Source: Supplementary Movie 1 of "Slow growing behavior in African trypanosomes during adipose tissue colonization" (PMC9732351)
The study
The authors infect mice with Trypanosoma brucei, the single-celled parasite that causes sleeping sickness, and compare the parasites in the blood with those in the gonadal adipose tissue, including their growth, cell cycle and response to drugs.

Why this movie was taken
It belongs to the cell-cycle analysis, in which parasites are staged by counting their kinetoplasts (mitochondrial DNA bodies) and nuclei. It is intravital imaging of the gonadal adipose tissue, through a glass window, of an anaesthetised male C57BL/6J mouse infected for 5 days with the monomorphic Lister 427 strain. FITC-Dextran (70 kDa, injected intravenously; yellow) labels vessels and tissue parenchyma. Hoechst (injected intravenously; blue, looks cyan here) labels kinetoplasts and nuclei. The parasites carry no other stated label. Single panel, 13 frames, with no printed clock or scale bar. The methods describe 5 s time lapses on a spinning disc confocal with a 63x objective, but the timing of this file is not stated.

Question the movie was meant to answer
Where can parasites be seen in the living fat tissue and its vessels, and what do they and their DNA labelling look like over time?

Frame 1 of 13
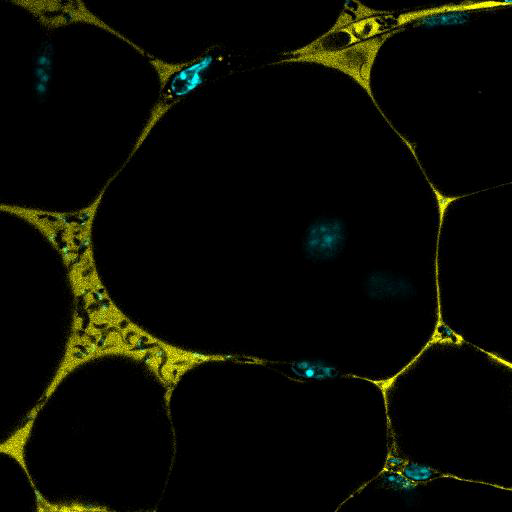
This is living gonadal fat, where each adipocyte is almost filled by one lipid droplet that excludes dextran, leaving large dark, rounded spaces. Between adipocytes run thin seams of interstitium that widen where several cells meet, with capillaries threaded through them. The 70 kDa dextran was injected into the blood but now also fills these seams, so it has crossed the vessel walls; infection may have increased that leakage, though this frame cannot show it. A narrow, brighter channel at the upper right, bounded by thin dark walls and holding dark cell bodies, is probably a capillary.

Trypanosoma brucei lives outside host cells and swims with a flagellum attached along its body. Here the parasites exclude dextran and appear as slender, curved shadows, densely packed in the broad interstitial wedge between adipocytes at the left, apparently outside any vessel. Fewer occupy the interstitium at the upper left, the seam beneath the central adipocyte and a pocket just outside the capillary. Small Hoechst spots accompany many of them, consistent with kinetoplasts and nuclei. The much larger Hoechst bodies are host nuclei, several with the bright chromocentres typical of mouse; those seen faintly over the central adipocyte probably lie out of focus.

By day 5, then, parasites have colonised the tissue space. The movie will test whether they move there, and whether their DNA can be counted for cell-cycle staging: one kinetoplast and one nucleus before replication, two of each before division.

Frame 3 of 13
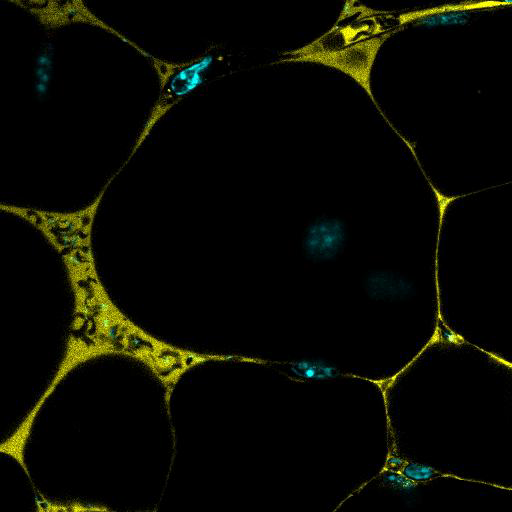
The parasites are alive and swimming in the interstitium: between frames nearly every slender shadow in the broad wedge changes position and curvature, while adipocyte borders and host nuclei stay put, which rules out tissue movement. The bodies bend in different ways and show no common direction, so their own flagella probably drive this rather than fluid flow. They also reach narrower spaces: the arm leading from the wedge to the lower-left junction held Hoechst-marked shadows at frame 1, a curved body lies in the junction at frame 2, and both are clear at frame 3, the parasites having swum on or left the optical plane.

The small Hoechst spots are rearranged along with the shadows, as expected if the DNA lies inside moving parasites. Individuals cannot be followed across such large jumps, and crossing bodies make it unsafe to assign spots to one cell, so kinetoplast and nucleus counts are not reliable here.

In the probable capillary, sinuous shadows now resemble trypanosomes. They carry no Hoechst spot, however, whereas parasites in the pocket just outside the vessel do, so they could equally be deformed red blood cells.

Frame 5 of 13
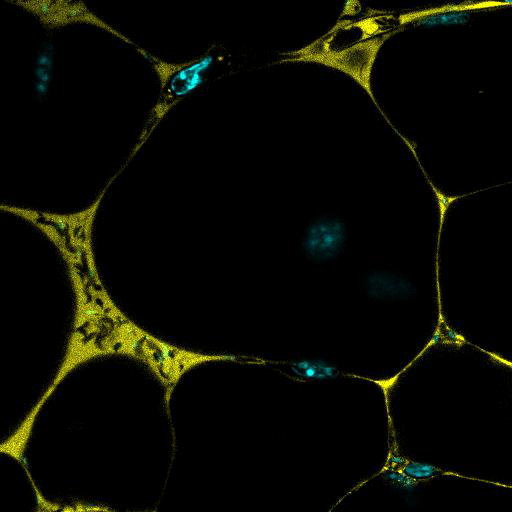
Parasites keep swimming within the broad wedge, where the tangle of bodies is completely rearranged at each frame yet stays crowded, so this pocket continues to hold a motile population. They probably also use the thin seams as passages. Beneath the central adipocyte, a small Hoechst spot sits in the seam at frame 3, is gone at frame 4, and is back at frame 5 beside a slender shadow that splits the dextran, almost exactly as at frame 1. One parasite may be moving back and forth there, or successive ones may take the same position. Near the bright, elongated host nucleus, dark bodies enter the seam at frame 4 and become thin streaks by frame 5. Hoechst spots also change in the small junctions on the right and in the pocket just outside the capillary.

In the probable capillary, the sinuous shadows give way to a smooth oval body without Hoechst, consistent with red blood cells. Its wide part is therefore still changing its contents, but at its narrow end a cluster of small dark compartments outlined by dextran has kept its place since frame 1, perhaps packed or lodged blood cells. The plasma remains brighter in dextran than the interstitium, supporting a vessel here.

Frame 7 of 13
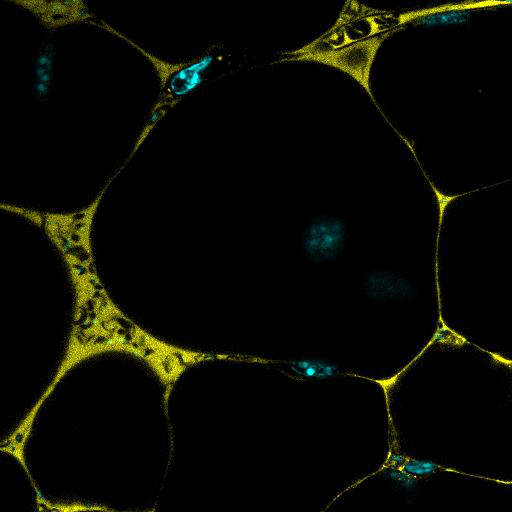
Parasites return to parts of the interstitial network they had left, while the main population stays in the broad wedge. In the lower-left junction, empty at frame 5, a faint Hoechst-marked shadow appears at frame 6 and a compact dark body with Hoechst at frame 7. A looped shadow with a Hoechst spot also occupies the seam below the bright, elongated host nucleus, and dark segments line the seam beneath the central adipocyte, as expected if slender, flexible cells squeeze between adipocytes.

Within the wedge, bodies reshuffle but remain concentrated along the central adipocyte, leaving the arm toward the lower-left junction almost free of them. The arm is passable, since it held parasites at frame 1, so its narrowness may simply make visits short or rare. Short oval shadows alongside long curved ones are probably bodies cut obliquely by the optical section, so they do not show a change of life-cycle stage.

The wide part of the probable capillary now holds rounded and curved bodies without clear Hoechst, most likely red blood cells, though some curved ones could be trypanosomes. The compartmented cluster at its narrow end has not moved.

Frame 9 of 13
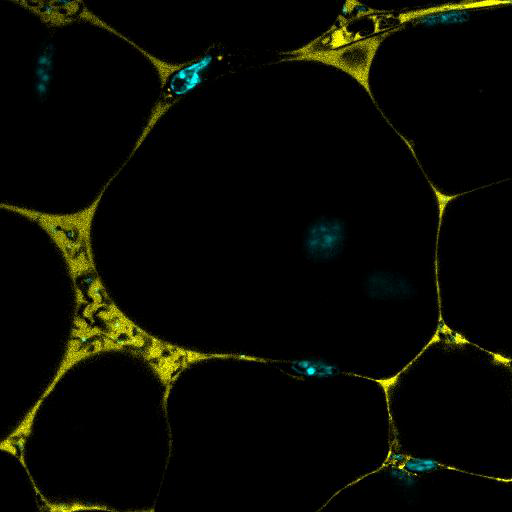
Parasites visit some outlying spaces only briefly and keep others occupied, so the interstitium behaves as a connected network with traffic through it. The looped shadow below the bright, elongated host nucleus is gone by frame 8, and the seam stays open. The lower-left junction empties at frame 8, when a single dark body sits at the mouth of the arm leading there, and holds a Hoechst-marked shadow again at frame 9; this may be the same parasite after crossing the arm. By contrast, the interstitium at the upper left, with several shadows and Hoechst spots at frame 9, has held changing shadows since the start, as has the pocket just outside the capillary.

In the wedge, bodies lying in the optical plane now show S-shaped bends, as expected from waves of the attached flagellum. Some spots sit inside shadows, but kinetoplast and nucleus still cannot be told apart. The tissue itself is slowly deforming: the host nucleus at the lower right has moved by more than a third of its length since frame 1, adipocyte borders much less. This is too small and smooth to explain the parasites' rearrangement.

In the probable capillary, plasma replaces the curved bodies while an oval one keeps its place, perhaps slowed or lodged blood cells.

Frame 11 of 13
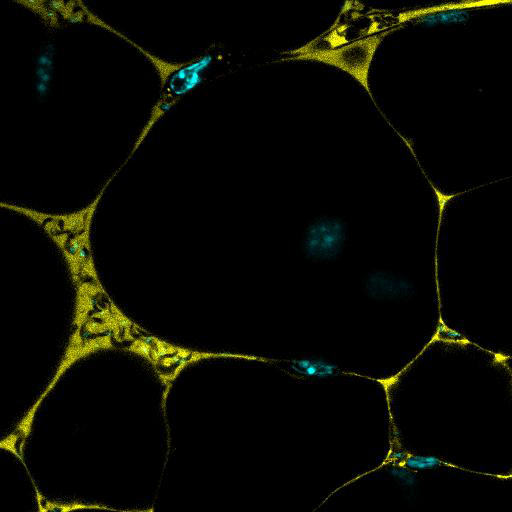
The parasites redistribute within the wedge between frames, so its crowding shifts from place to place. The narrow upper neck fills with curved and looped bodies at frame 10. The corner nearest the seam beneath the central adipocyte holds little more than one clear body then, but a coiled, Hoechst-marked tangle at frame 11. Swimming in and out of the optical plane could contribute as much as movement along the wedge.

Traffic through the seams continues. A long, thin shadow splits the dextran beneath the central adipocyte at frame 10 and is gone at frame 11. Looped shadows return below the bright, elongated host nucleus, leaving a Hoechst spot there at frame 11.

In the neck, neighbouring Hoechst spots at frame 11 could belong to one cell or two, so staging remains unsafe.

The probable capillary hardly changes by comparison. A dark mass fills the same stretch as the oval body did, now with several outlined cells visible within it, and the plasma gap beside it stays open. Blood cells here therefore seem slowed or held up, although similar cells replacing one another cannot be excluded.

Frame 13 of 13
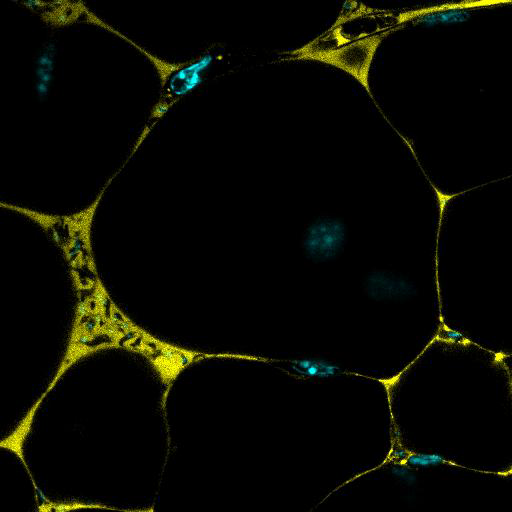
The parasites keep swimming to the end of the movie, with no sign that they settle, stop or leave the broad wedge. The coiled tangle in the corner loosens into elongated bodies by frame 12. At frame 13 dextran fills most of that corner, with a Hoechst-marked shadow and a loop at the mouth of the seam beneath the central adipocyte. The vacated space is thus open interstitial fluid that parasites displace only while present. Meanwhile the neck is crowded again, and the lower-left junction, which held a curved shadow at frame 11, stays empty.

A Hoechst spot remains below the bright, elongated host nucleus throughout, shifting slightly, so one parasite may be lingering there, although successive visitors are possible. In the probable capillary, a large dark oval, probably blood cells, fills the stretch that has been dark since frame 9, beside the same plasma gap, so the contents still look nearly stationary. None of these bodies carries Hoechst.

No division can be identified. The movie supports motile, extravascular parasites carrying Hoechst-labelled DNA, but parasites inside the vessel remain only possible, and reliable staging would need stationary cells.

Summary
The fat houses an extravascular population of swimming trypanosomes. Lipid-filled adipocytes leave wide interstitial wedges joined by thin seams, and dextran that has escaped the blood fills them, so parasites appear as moving shadows. The file gives no reliable interval, so I use frame numbers. From frame 1 parasites crowd the broad wedge, and at each later frame their bodies are completely rearranged without a common direction, while most adipocyte borders and nuclei move little, so flagellar swimming is the likely driver. They also occupy the upper-left interstitium and a pocket just outside the probable capillary from frame 1, and visit other spaces briefly. The lower-left junction is occupied at frame 2, empty at frame 5, occupied at frame 7 and empty at frame 13, and parasites enter the seam below the bright, elongated nucleus by frame 4. The wedge stays populated throughout, although one corner goes from a coiled tangle at frame 11 to nearly clear at frame 13. Meanwhile the probable capillary rearranges its contents, most likely blood cells, in the early frames but changes little from frame 9. No division is identifiable.

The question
The movie answers this partly. It clearly shows parasites in the interstitium: they fill the wedge in every frame, with further Hoechst-marked shadows at the upper left (frames 4 and 9), beside the capillary but outside its wall (frames 4 and 9), below the elongated nucleus (frame 7) and in the lower-left junction (frame 7). This agrees with electron microscopy of infected gonadal fat, which found trypanosomes between adipocytes and beside capillaries (PMC4906371). They are slender, curved or looped, and move from frame to frame. Small Hoechst spots accompany many bodies, so their DNA is labelled in living tissue. Parasites inside the vessel are only possible: the movie's legend names the vasculature too, but the curved shadows in the lumen (frames 2, 3 and 7) carry no Hoechst spot and could be blood cells. Kinetoplast and nucleus counts cannot be assigned to moving, overlapping bodies, so the movie does not stage the cell cycle.

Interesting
Parasites crowd the wedge and move through the pocket on one side of the probable capillary, yet the broad space on its other side stays almost unchanged, with only a thin shadow that may be a fibre or a single parasite. Occupancy is clearly uneven in this plane; its cause is a guess, perhaps local entry, growth or matrix density. Volume imaging with a vessel-wall label and collagen second-harmonic signal would test this.

The probable capillary may be flowing poorly. A compartmented cluster without Hoechst stays at its narrow end throughout, largely unchanged until about frame 11, and from frame 9 a dark mass and a plasma gap keep their places. Lodged red cells or platelets are a guess; anaesthesia, the window or infection could each slow flow, and fast imaging with labelled red cells and platelets, in infected and uninfected mice, would tell.

Dextran forms puncta near host nuclei, at the lower right and beside the elongated nucleus. Macrophages or stromal cells may be taking it up; I am moderately unsure, since thin extracellular pockets could look similar. A macrophage reporter and a lysosome dye would help, with uninfected mice to show whether infection matters.

At the lower right, the host nucleus shifts with its seam by about two-thirds of its length between frames 1 and 13 and becomes longer and narrower, while the two faint central nuclei hold still and other adipocyte borders move much less. The shift is clear and gradual, mostly after frame 3; local tissue deformation or a focal change seems likelier than a crawling cell, because the seam moves too. Fast z-stacks with a membrane label would separate these.

